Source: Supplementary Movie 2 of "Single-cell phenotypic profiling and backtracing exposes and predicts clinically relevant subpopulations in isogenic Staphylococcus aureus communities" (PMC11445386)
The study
The authors label bacteria with fluorescent probes, sort single cells by flow cytometry, and follow each cell's growth in liquid or on agar to link its fate to its labelling at sorting.

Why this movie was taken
It follows colony formation by the vancomycin-intermediate S. aureus strain Mu50 on Mueller-Hinton agar with vancomycin at 0.25x MIC (2 µg/ml), at 37 °C. Supplementary Movie 1 is the counterpart without antibiotic. Propidium iodide-negative (putatively live) cells were sorted singly in a 96-position layout. This is ordinary camera imaging of the plate, not fluorescence. Software detects and tracks colonies; the green numbers and outlines are probably track labels and detected contours, and the blue numbers probably estimated sizes in pixel units (the overlay, including the red mark, is not explained). The methods give one image every 5 min for 24 or 48 h; which applies here is not stated, and many frames are duplicates. No clock or scale bar.

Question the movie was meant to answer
When do colonies become detectable on vancomycin agar, and how does their size change over time?

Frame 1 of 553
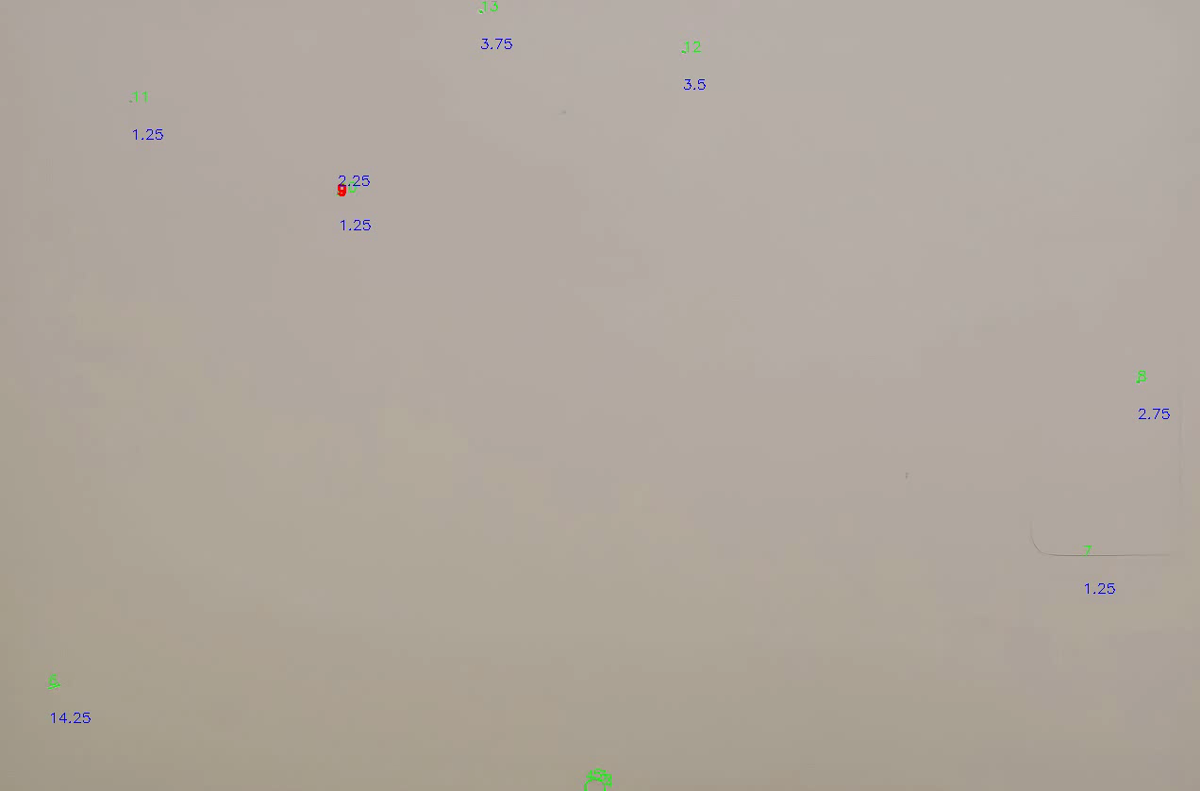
Single Mu50 cells, if the sort delivered one to each of the 96 positions, are now sitting on agar, each a coccus about 1 µm across and far too small for this camera to resolve. Each was propidium iodide-negative, meaning its membrane kept the dye out at sorting; that makes it putatively alive but does not guarantee it can divide. To become visible, a founder must adapt to the agar and then double perhaps twenty times, piling its daughters into a mound that alters the light from the plate.

Vancomycin works against this by binding D-Ala-D-Ala on lipid II and nascent peptidoglycan, blocking wall assembly at the septum. In other work, Mu50 resists through a thickened wall rich in free D-Ala-D-Ala ends, which trap the drug before it reaches the membrane. At a quarter of the MIC most founders should probably still grow, perhaps after a longer or more variable lag, and detection times and colony sizes will test that.

For now, no colony is visible. The few detections are scattered without any 96-position array, and one lies on a line that is probably a plate feature, so they are probably specks or edges rather than growth. The close-up region is bare agar apart from one such detection.

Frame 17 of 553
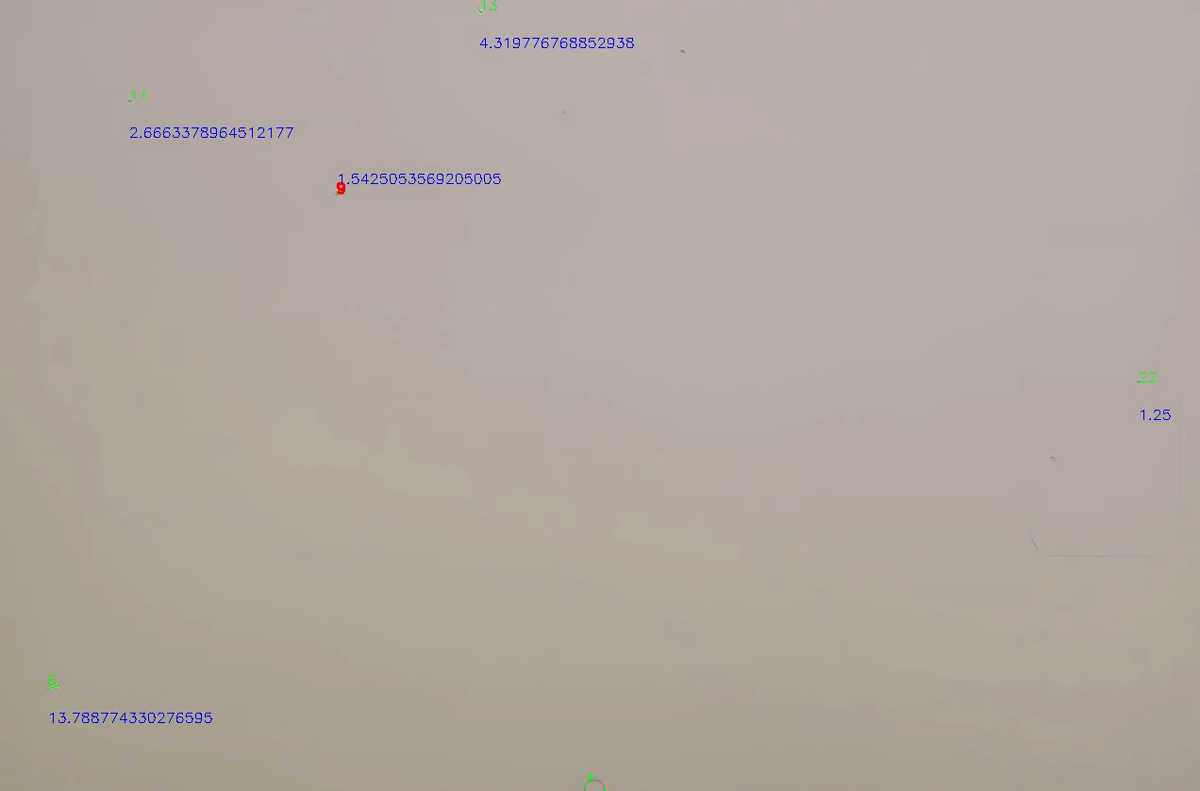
The founders have still produced no visible colony, as expected this early. At one image per 5 min, this interval covers at most about 80 min, less if frames are repeated. Even unstressed S. aureus, dividing about every 25 to 30 min in rich medium, would manage only about three doublings, leaving microcolonies of a few cells that are still invisible here. Some cells are probably still in lag, adjusting to agar and rebuilding wall while vancomycin occupies part of their lipid II. The frames cannot separate lag from slow division or death.

The detections behave like specks: the largest wavers around 14 without a trend, the red-marked one shrinks after a brief rise, and others drop out or are relabelled. The small gains in two tracks are too slight and unsteady to count as growth. One dark speck vanishes and another appears near the plate line, more like shifting debris than a non-motile coccus founding a colony.

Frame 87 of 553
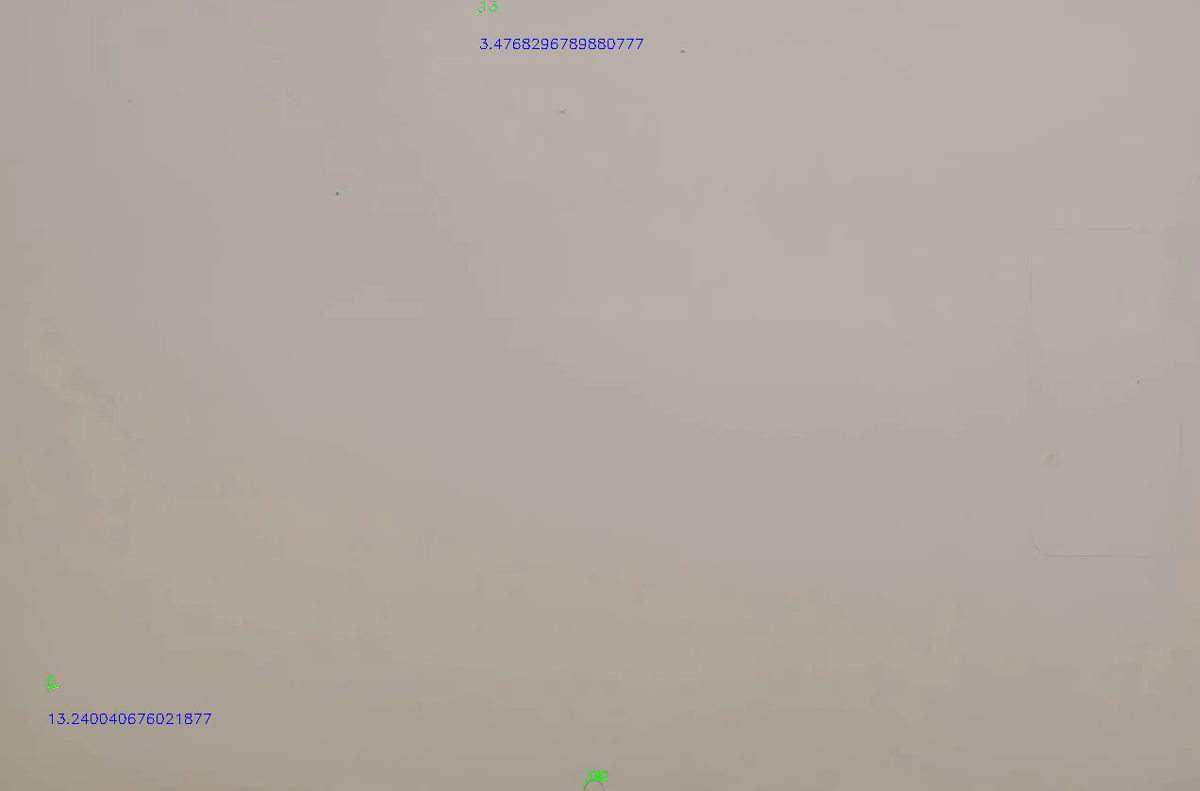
The founders have still built no visible colony, so any descendants remain too few or too thinly piled to register on this camera. The interval covers at most about 6 h, and the movie so far at most about 7 h, less where frames repeat. If the full time has passed, unstressed S. aureus after a short lag could have doubled perhaps 12 to 14 times, giving thousands of cells in a mound probably only tens of micrometres wide. Absence of colonies is therefore not yet evidence of killing. Mu50's costly thick wall probably slows division even without drug, and vancomycin may slow it further, but only the antibiotic-free movie can separate these effects.

The existing detections do not behave like growth: the largest fluctuates between about 12.8 and 13.8, and another falls to about 3.5 and stays almost flat. Three others lose their labels while small dark specks stay in place without enlarging, including the formerly red-marked one, consistent with inert debris rather than dividing cells.

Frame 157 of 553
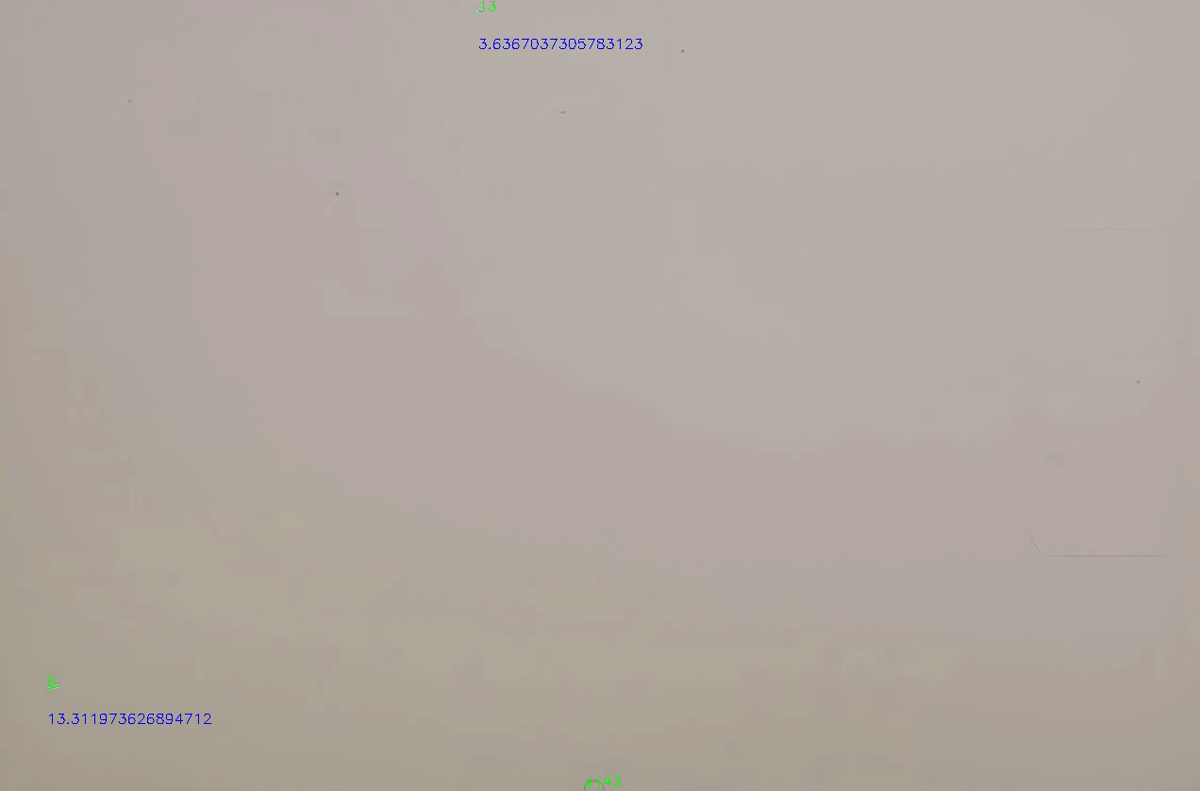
The founders still show no colony, and this now points to an effect of vancomycin. On the antibiotic-free plate, filmed over almost the same number of frames, close to nine in ten of the 96 sites are already labelled by this point, so Mu50's own slow growth cannot by itself explain the empty agar here, if both plates were imaged at the same interval.

The movie has covered at most about 13 h. Mu50 without drug doubles in about 37 min in broth, against 26 min for a susceptible relative (PMC4879404), so roughly twenty doublings take a little over 12 h, close to when the antibiotic-free colonies register if frames are 5 min apart. A 24 h run would demand a doubling time near 19 min, so the longer clock is more likely. The founders here are probably lagging longer or dividing more slowly while vancomycin occupies lipid II; death of some cannot be excluded.

One speck already present earlier is briefly labelled, then loses its label without enlarging. The two long-lived tracks rise slightly, to about 3.6 and 13.3, but the larger touched 13.5 and fell back, unlike an expanding colony.

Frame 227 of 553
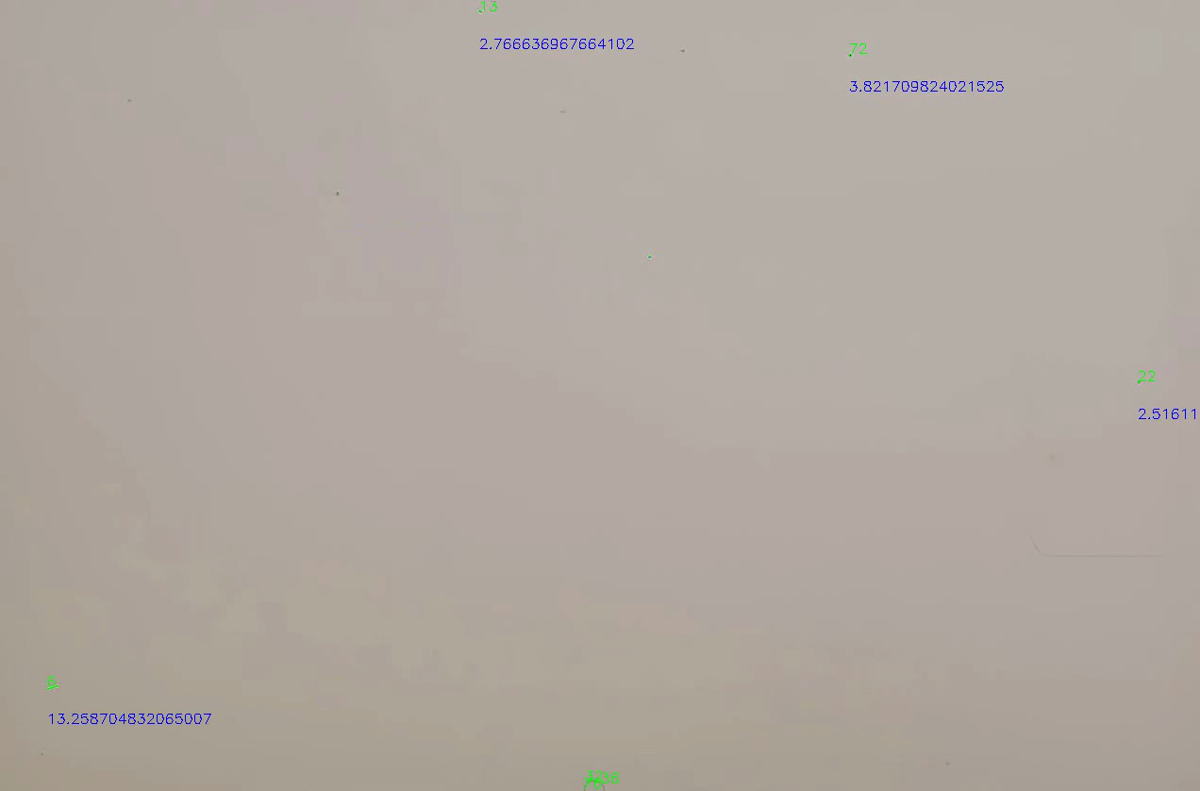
The first founder has now produced a visible colony. A dot emerges on previously clear agar at about frame 193, darkens steadily, is outlined by about frame 200 and is labelled by 205, its reading rising from 2.9 to 3.8. Inert debris might land suddenly but would not keep darkening; descendants thickening a mound would. The reading then holds at 3.8, probably because a mound this small spans too few detector steps to show gradual widening. A second dot nearer the centre follows from about frame 218 and is outlined but not yet labelled. These are too few to show a 96-position array.

The first colony therefore took at most about 16 h to become visible. On the antibiotic-free plate all 96 sites are labelled by frame 177, so even the fastest founder here trails the slowest there. Vancomycin is the obvious difference, probably lengthening lag or slowing septal wall synthesis, though only one plate of each kind can be compared.

The older detections still behave as inert: one falls from about 3.6 to 2.8, and the largest briefly reaches 14.2 before returning to 13.3.

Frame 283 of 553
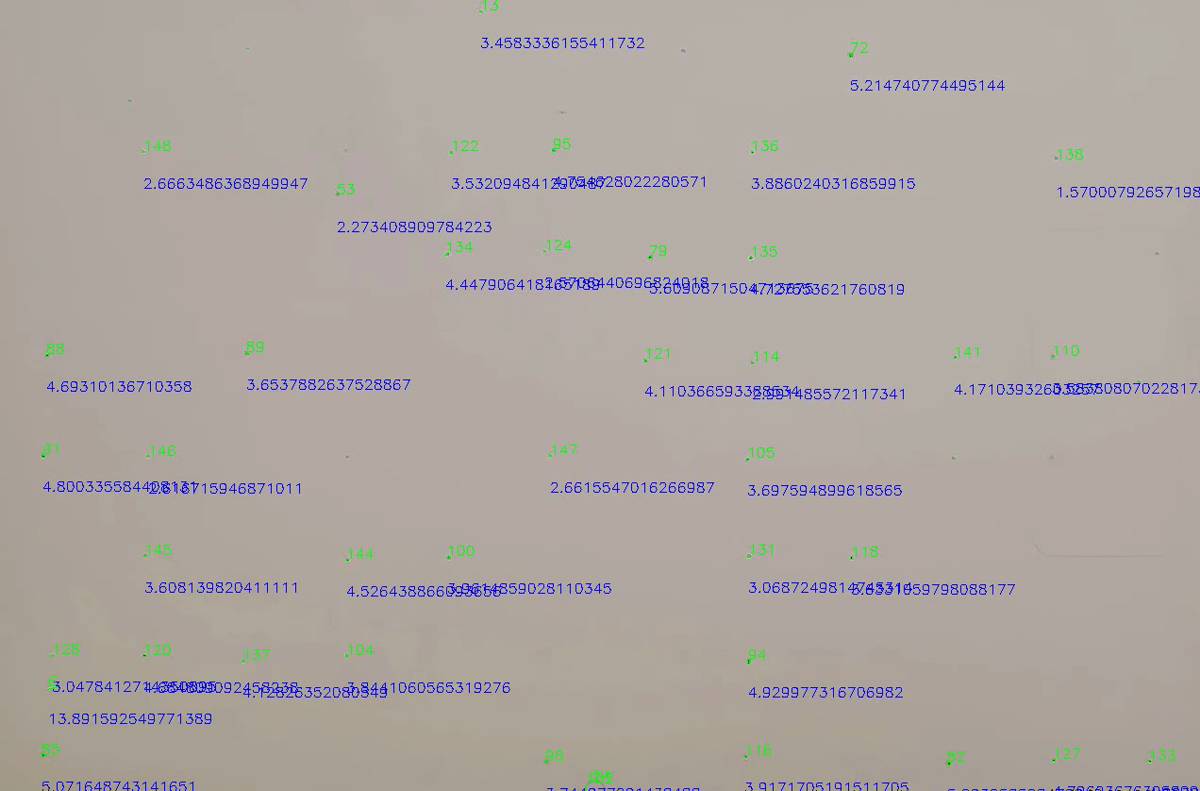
The founders are now reaching visible size in numbers: descendants of single Mu50 cells have piled up enough to register at 36 sites of a regular 12-by-8 lattice, matching the sort layout. Only one site was labelled when this interval began and about 20 by frame 265. The two earliest dots both sit on the lattice and have grown to about 5.2 and 5.6.

Colonies appear in a stagger over at most about 4.7 h. On the antibiotic-free plate the middle half of the founders register within about 10 frames, so this broader spread probably reflects lag or division rate becoming more variable as vancomycin slows septal wall synthesis more in some lineages, though detector threshold and relabelling blur exact times. Some early colonies enlarge steadily, such as one going from 4.0 to about 5, while another stays near 3.7, within measurement noise. Empty sites may hold late or non-dividing founders; failed delivery is less likely to explain most of them, because the antibiotic-free plate filled all 96.

The large off-lattice detection still fluctuates near 13 to 14, as inert material would.

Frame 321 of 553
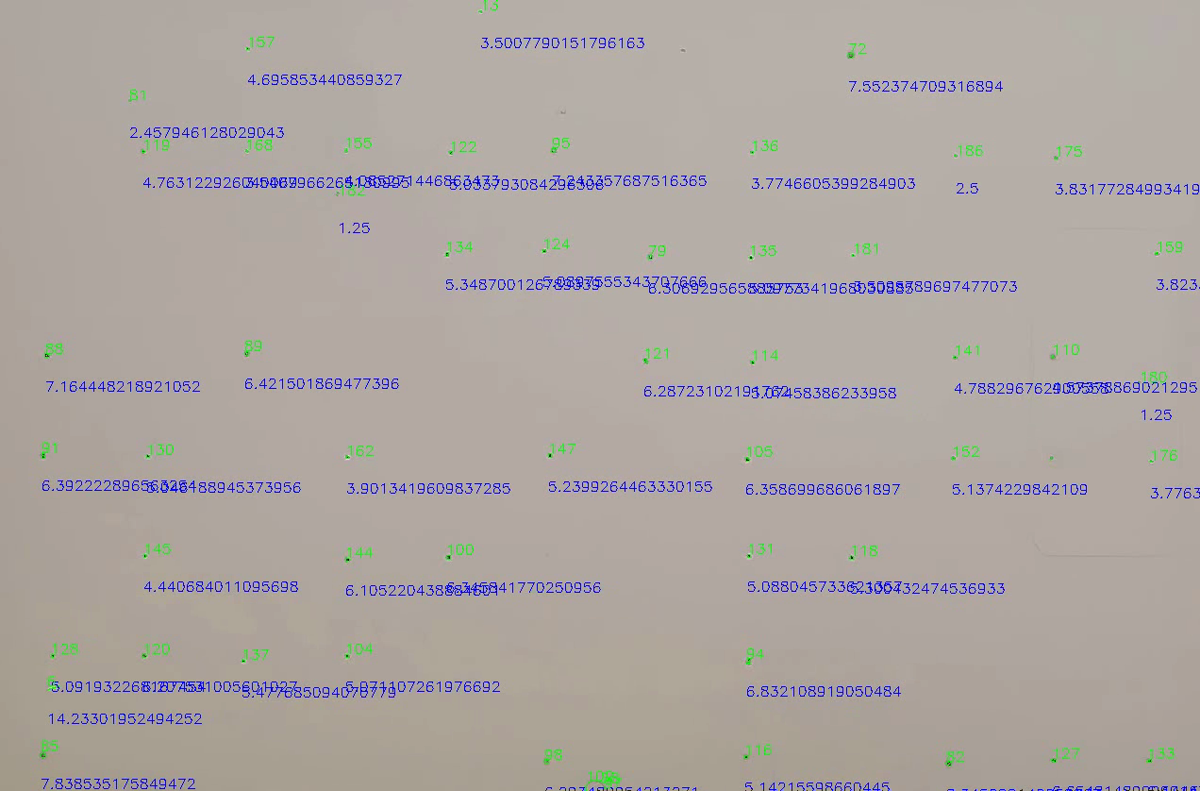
The colonies are now clearly expanding as dividing cells push their neighbours outward, with most tracked lattice sites enlarging over at most about 3.2 h. An early colony goes from 5.2 to 7.6, and later ones from 3.7 to 6.4 and 2.7 to 5.2. If these values are diameters and the mounds keep their shape, that is roughly 1.5 to 3 doublings of volume; the youngest values are least reliable. Growth may be spreading mainly at the margins, but cannot be localised here.

Nine more sites become labelled, making 45. Some were already faint dots, but others mark late-emerging lineages, so lag or division rate still differs between founders.

Two colonies stay near 3.8, but others paused there before jumping: the readings tend to move in steps of about 1.25, so pixel-limited detection can mimic slow growth. Most founders that formed colonies clearly keep dividing at this sub-MIC dose, although half of them registered more than about 120 frames, at most 10 h, after the typical founder on the antibiotic-free plate. Off-lattice specks remain without sustained growth.

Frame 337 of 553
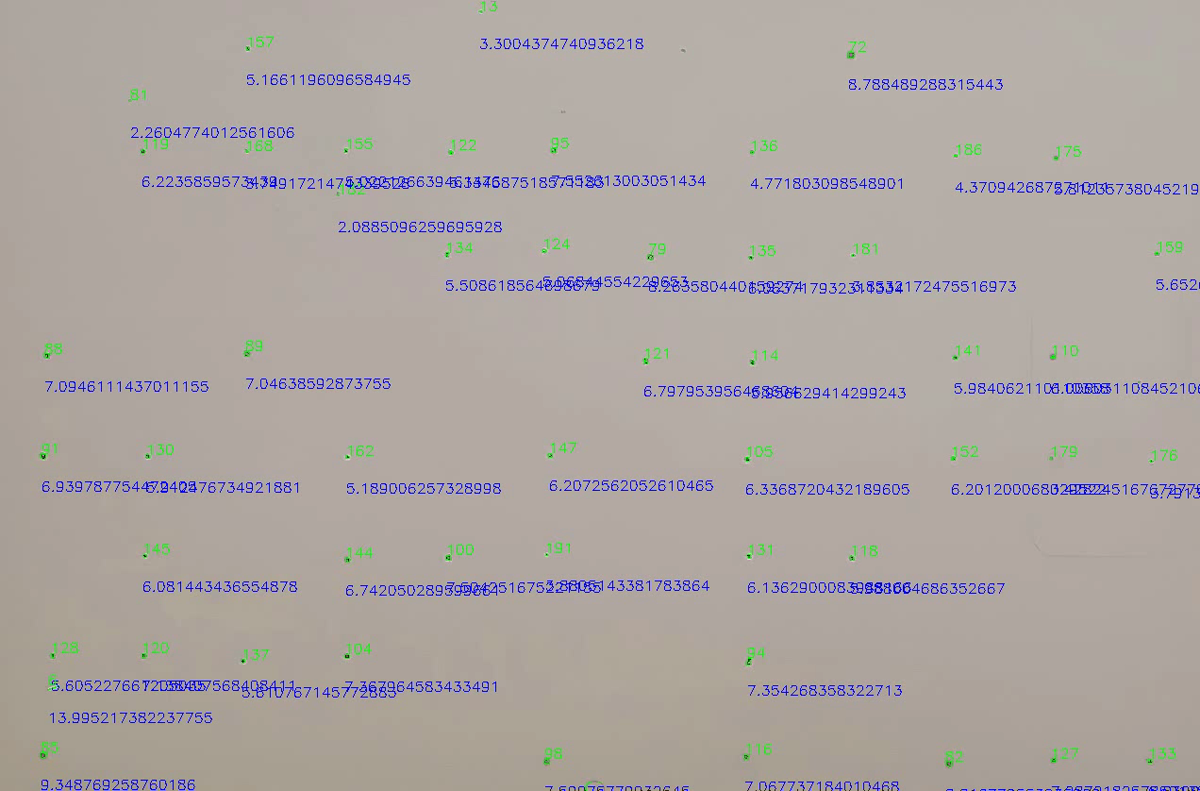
Dividing Mu50 cells keep enlarging most tracked colonies over at most about 80 min, so the founders that reached visibility have sustained growth on vancomycin. Some later colonies gain quickly, from 4.4 to 6.1 and 5.1 to 7.1, while two of the largest go from 7.6 to 8.8 and 7.8 to 9.3. If these values are diameters and mound shape is constant, that is about 1.4 volume doublings against 0.7. Similar outward advance adds proportionally less to a bigger mound, so the difference need not mean that cells in older colonies have slowed.

One colony stays near 6.3 and another near 3.8, but several that sat near 3.8 earlier have now expanded, which supports pixel-limited detection over arrest. The readings also seem smoothed, so exact growth rates are uncertain.

Two more lattice sites become labelled by about frame 332, bringing the total to 47: one previously faint dot, now at 3.9, and one growing on a faint mark that has been in the agar since the first frames. Late founders are still joining. The large off-lattice object remains near 14.

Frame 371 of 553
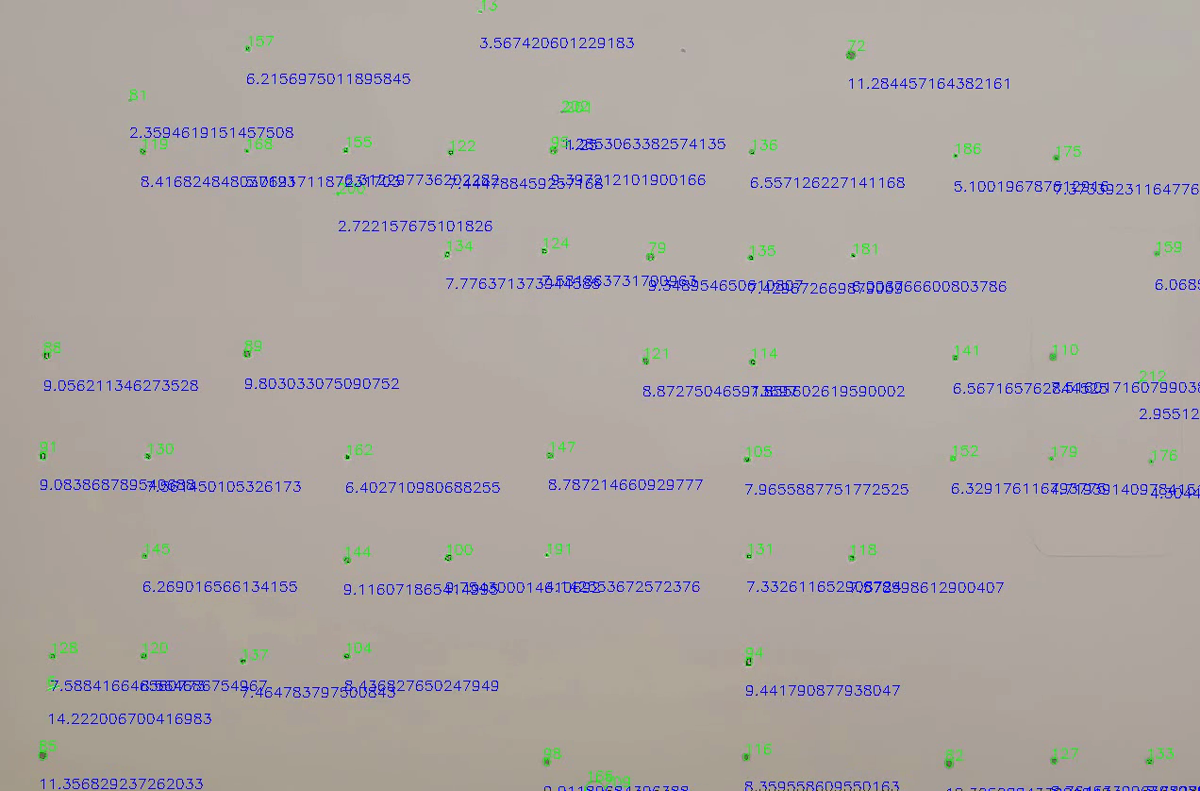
Established Mu50 colonies keep widening on vancomycin, adding similar absolute widths across different starting sizes: over at most about 2.8 h, three rise from 6.2 to 8.8, 7.0 to 9.8 and 8.8 to 11.3. If these are diameters, this fits outward advance driven by a rim of roughly constant width. The rim could set the pace because edge cells are better fed, or because buried cells are turned upright and push upward instead of outward; in E. coli colonies, linear spreading was traced to such mechanics rather than to nutrient gradients (PMC12106844). Spherical cocci may not follow that model, and nothing here separates the two.

The 11.3 colony widens at nearly its previous pace per frame, while another large one holds near 11.4 at the last readings. A few colonies barely change, from 6.1 to 6.3, 6.2 to 6.3 and 3.9 to 4.1. Others paused near 6.3 or 7.6 before jumping, so these plateaus are probably pixel steps, though slower division could contribute.

No new lattice site joins. The new labels lie off-lattice, so emergence has tapered; the remaining gaps may hold non-dividing or very late founders, or a few unfilled positions.

